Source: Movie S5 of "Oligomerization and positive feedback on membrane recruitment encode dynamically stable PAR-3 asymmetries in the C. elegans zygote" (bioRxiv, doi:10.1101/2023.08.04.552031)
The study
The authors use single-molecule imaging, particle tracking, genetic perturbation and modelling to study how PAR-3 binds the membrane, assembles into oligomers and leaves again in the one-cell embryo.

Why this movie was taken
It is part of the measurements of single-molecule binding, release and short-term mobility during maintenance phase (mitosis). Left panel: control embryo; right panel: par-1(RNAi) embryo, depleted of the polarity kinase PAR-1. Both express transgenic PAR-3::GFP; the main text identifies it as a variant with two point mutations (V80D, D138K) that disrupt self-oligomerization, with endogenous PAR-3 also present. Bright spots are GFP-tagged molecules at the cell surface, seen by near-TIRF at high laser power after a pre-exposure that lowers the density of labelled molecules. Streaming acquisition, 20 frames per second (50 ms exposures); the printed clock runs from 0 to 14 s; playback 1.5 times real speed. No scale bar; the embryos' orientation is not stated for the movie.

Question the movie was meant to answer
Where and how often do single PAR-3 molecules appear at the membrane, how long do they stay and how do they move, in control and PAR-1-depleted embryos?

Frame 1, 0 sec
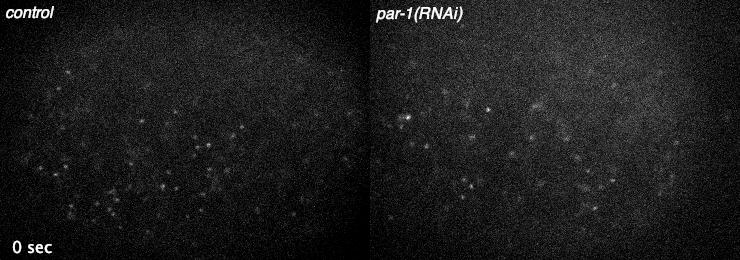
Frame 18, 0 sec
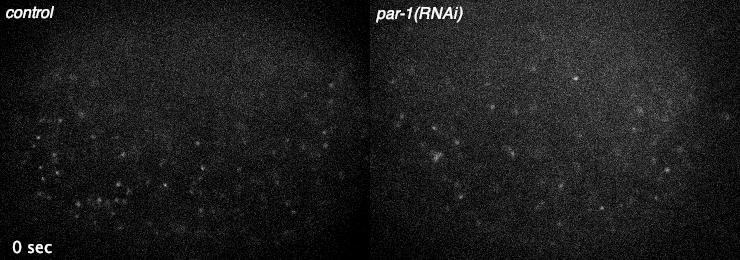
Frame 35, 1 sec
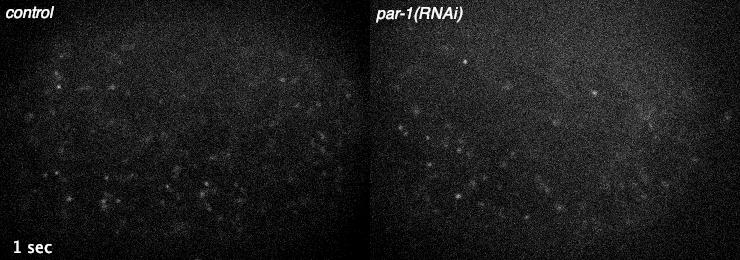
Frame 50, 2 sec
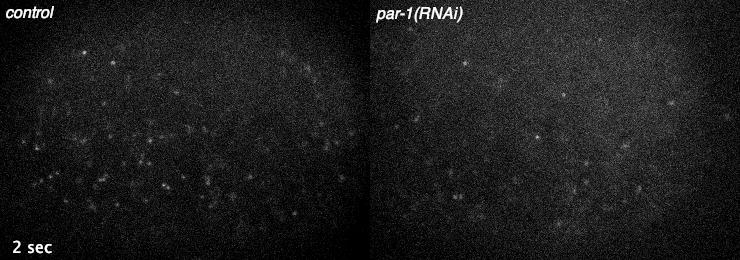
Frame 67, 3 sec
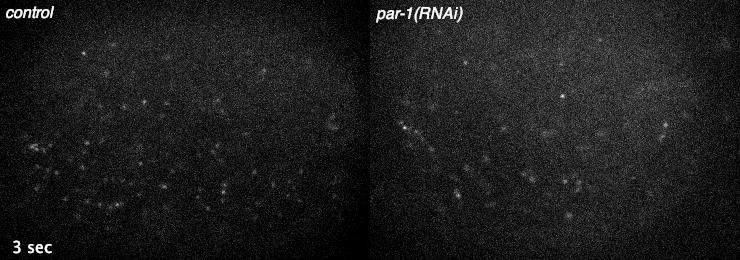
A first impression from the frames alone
Dwell distribution of the oligomerization-impaired variant has a long tail, so one release rate does not describe it. The track counts in the notes give a median near 0.25 s among tracks of at least three exposures, with about 18% (control) and 21% (depleted) reaching 0.5 s, about 7% reaching 1 s and about 2% reaching 2 s; single holds last about 6 s. A single exponential fitting that median would leave almost nothing beyond 1 s. The tail also implies that many short visits are release or loss from tracking rather than bleaching: if bleaching alone ended visits in about a quarter second, a 6 s survival of one fluorophore would be very unlikely, unless replacement at one site mimics it. A defective monomer might have been expected to show mainly one weak state, so at least two binding states, or a mixture of free monomers and molecules held by endogenous PAR-3, is inferred. The tail looks alike with and without PAR-1, suggesting the firm state does not need PAR-1 loss. Caveats are one embryo per condition, mislinking and replacement in place.

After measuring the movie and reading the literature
Long-lived tail of weakly sticking polarity molecules
In two embryos, most copies of a PAR-3 protein that cannot self-assemble are tracked at the cell surface for a fraction of a second and about 6-8% for a second or more, which the source paper already plots and reads as two membrane-bound states.

PAR-3 is a scaffold that marks the front of the worm zygote. Here single GFP-tagged copies of a variant that cannot self-assemble land on the membrane and leave. The first reader saw that most leave quickly while a few stay for seconds, and inferred at least two binding states.

The test that would settle two release rates cannot be made on this movie, and the substitute came out against it. Molecules simulated with one loss rate but two mobilities, passed through my tracker, reproduce the survival values closely and also prefer a two-exponential fit in 2 of 2 runs. Fast molecules are simply lost by the tracker.

The tail itself is real. In the control 68 of 808 tracks and in the par-1(RNAi) embryo 30 of 493 last at least 1 s, with a median of 0.20 s in both. Shuffling frames at the same setting leaves none; a looser linker leaves at most one per shuffle. Long tracks move less and are brighter than short ones. One rate with one mobility fails at 2 s. Movie S4, with endogenous PAR-3, has a heavier tail, 166 of 1179.

The slow rate, 1.1/s in both embryos and in S4, equals the paper's bleaching rate of 1.04/s. The similar tails with and without PAR-1 therefore say little about true slow release. No difference was detected, but with one embryo each that is weak.

The paper makes the claim itself. Figure 5C,E plots two-exponential fits for this variant in 9 control and 10 par-1(RNAi) embryos, and the text concludes a fast-releasing diffusive state and, 'unexpectedly', a slow-releasing sub-diffusive state. Bleaching was measured by duty ratio and subtracted, and a second CR1 mutant behaves alike. The alternative that slow molecules are all held by endogenous PAR-3 is disfavoured: in par-3(it71) embryos the curves are still bent, though the tail is shorter. I did not see a detection-loss control for the variant, so that caveat stays open.

What the immobile molecules bind is untested. The leftover is 5 of 938 control tracks of at least 5 s, with some recurrence at the same places; debris, clusters or uneven density explain this equally well.

Verdict: real observation, explanation partly supported because it is not derivable from this movie alone, and both already in the source paper. Nothing is left as new.

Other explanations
1. One loss rate, two mobilities, fast molecules lost by the tracker: fits this movie. Against it: my simulations were not fitted exhaustively, had lower brightness (z 7.7 vs 8.6) and more tracks (1496 vs 938). About 15% as the full explanation. The paper's threshold test (S3A-C) uses endogenous PAR-3, so I did not see this excluded for the variant. 
2. One rate, one mobility: with hysteresis linking, runs matching S(0.5 s) leave 3-4% at 1 s and about none at 2 s, against 7.5% and 3.5%. However, without gap closing a true 1.3/s loss gives median 0.20 s and 3.8% >=1 s purely by dropouts, so the short median is partly a tracking product. About 3%. 
3. Mislinking: rejected for the >=1 s tail at strict settings, but may supply up to about 15% of the shortest control tracks. 
4. Replacement at one site or non-bleaching particles: possible for extreme tracks. A loss of 1.04/s predicts about 12 control tracks >=3 s (13 seen) and 1-2 >=5 s (5 seen); the prediction uses the no-gap fit and the counts use hysteresis linking, so it is rough (arithmetic mine). After a one-frame gap a new spot starts within 3 px in 70/268 control track ends versus 1.1% background, mostly as expected from dropouts, but replacement is not excluded. At least one static spot is outside the par-1 embryo. 
5. Tail only from molecules held by endogenous PAR-3: disfavoured as a full account; in par-3(it71) the curves remain bent, though the tail is shorter (1e-5 near 2.2 s versus about 3-4 s) and equal at both ends (Figure S6I-L). Partial contribution remains possible.

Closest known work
PMC11383301 (the source preprint, opened by DOI): same molecule, movie, conditions and conclusion; nothing in the finding is left as new. 
PMC10238861 (opened in passages): single-molecule tracking of Halo::PAR-3(delta69-82), faster mean diffusivity than wild type; cites earlier PAR-2 and PAR-3 tracking (Arata 2016; Chang and Dickinson 2022, not opened) with sub-populations of much longer dwell, and warns that bleaching and tracking error limit off-rates. Differs: no V80D,D138K release curves in the passages read. 
PMC7000831 (opening only): general method for several dissociation rates under bleaching.

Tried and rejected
Mislinking as the source of the >=1 s tail. One rate with one mobility. Position mixing as sole cause: the fits keep two rates in each half, but right-half intervals are wide, e.g. par-1 slow 0.48-2.94/s. Results against my reading: isolated-only tracks cut the tail to 2.6% (control) and 2.7% (par-1), a filter biased against long tracks; dropping places shared with other long tracks leaves 6.9% and 5.3%. AIC preference for two exponentials is not specific. Longer tracks are also brighter (rank correlation 0.45 and 0.34), so brightness-dependent detection shapes apparent dwell. Three exponentials gain nothing consistent from 6 frames on.

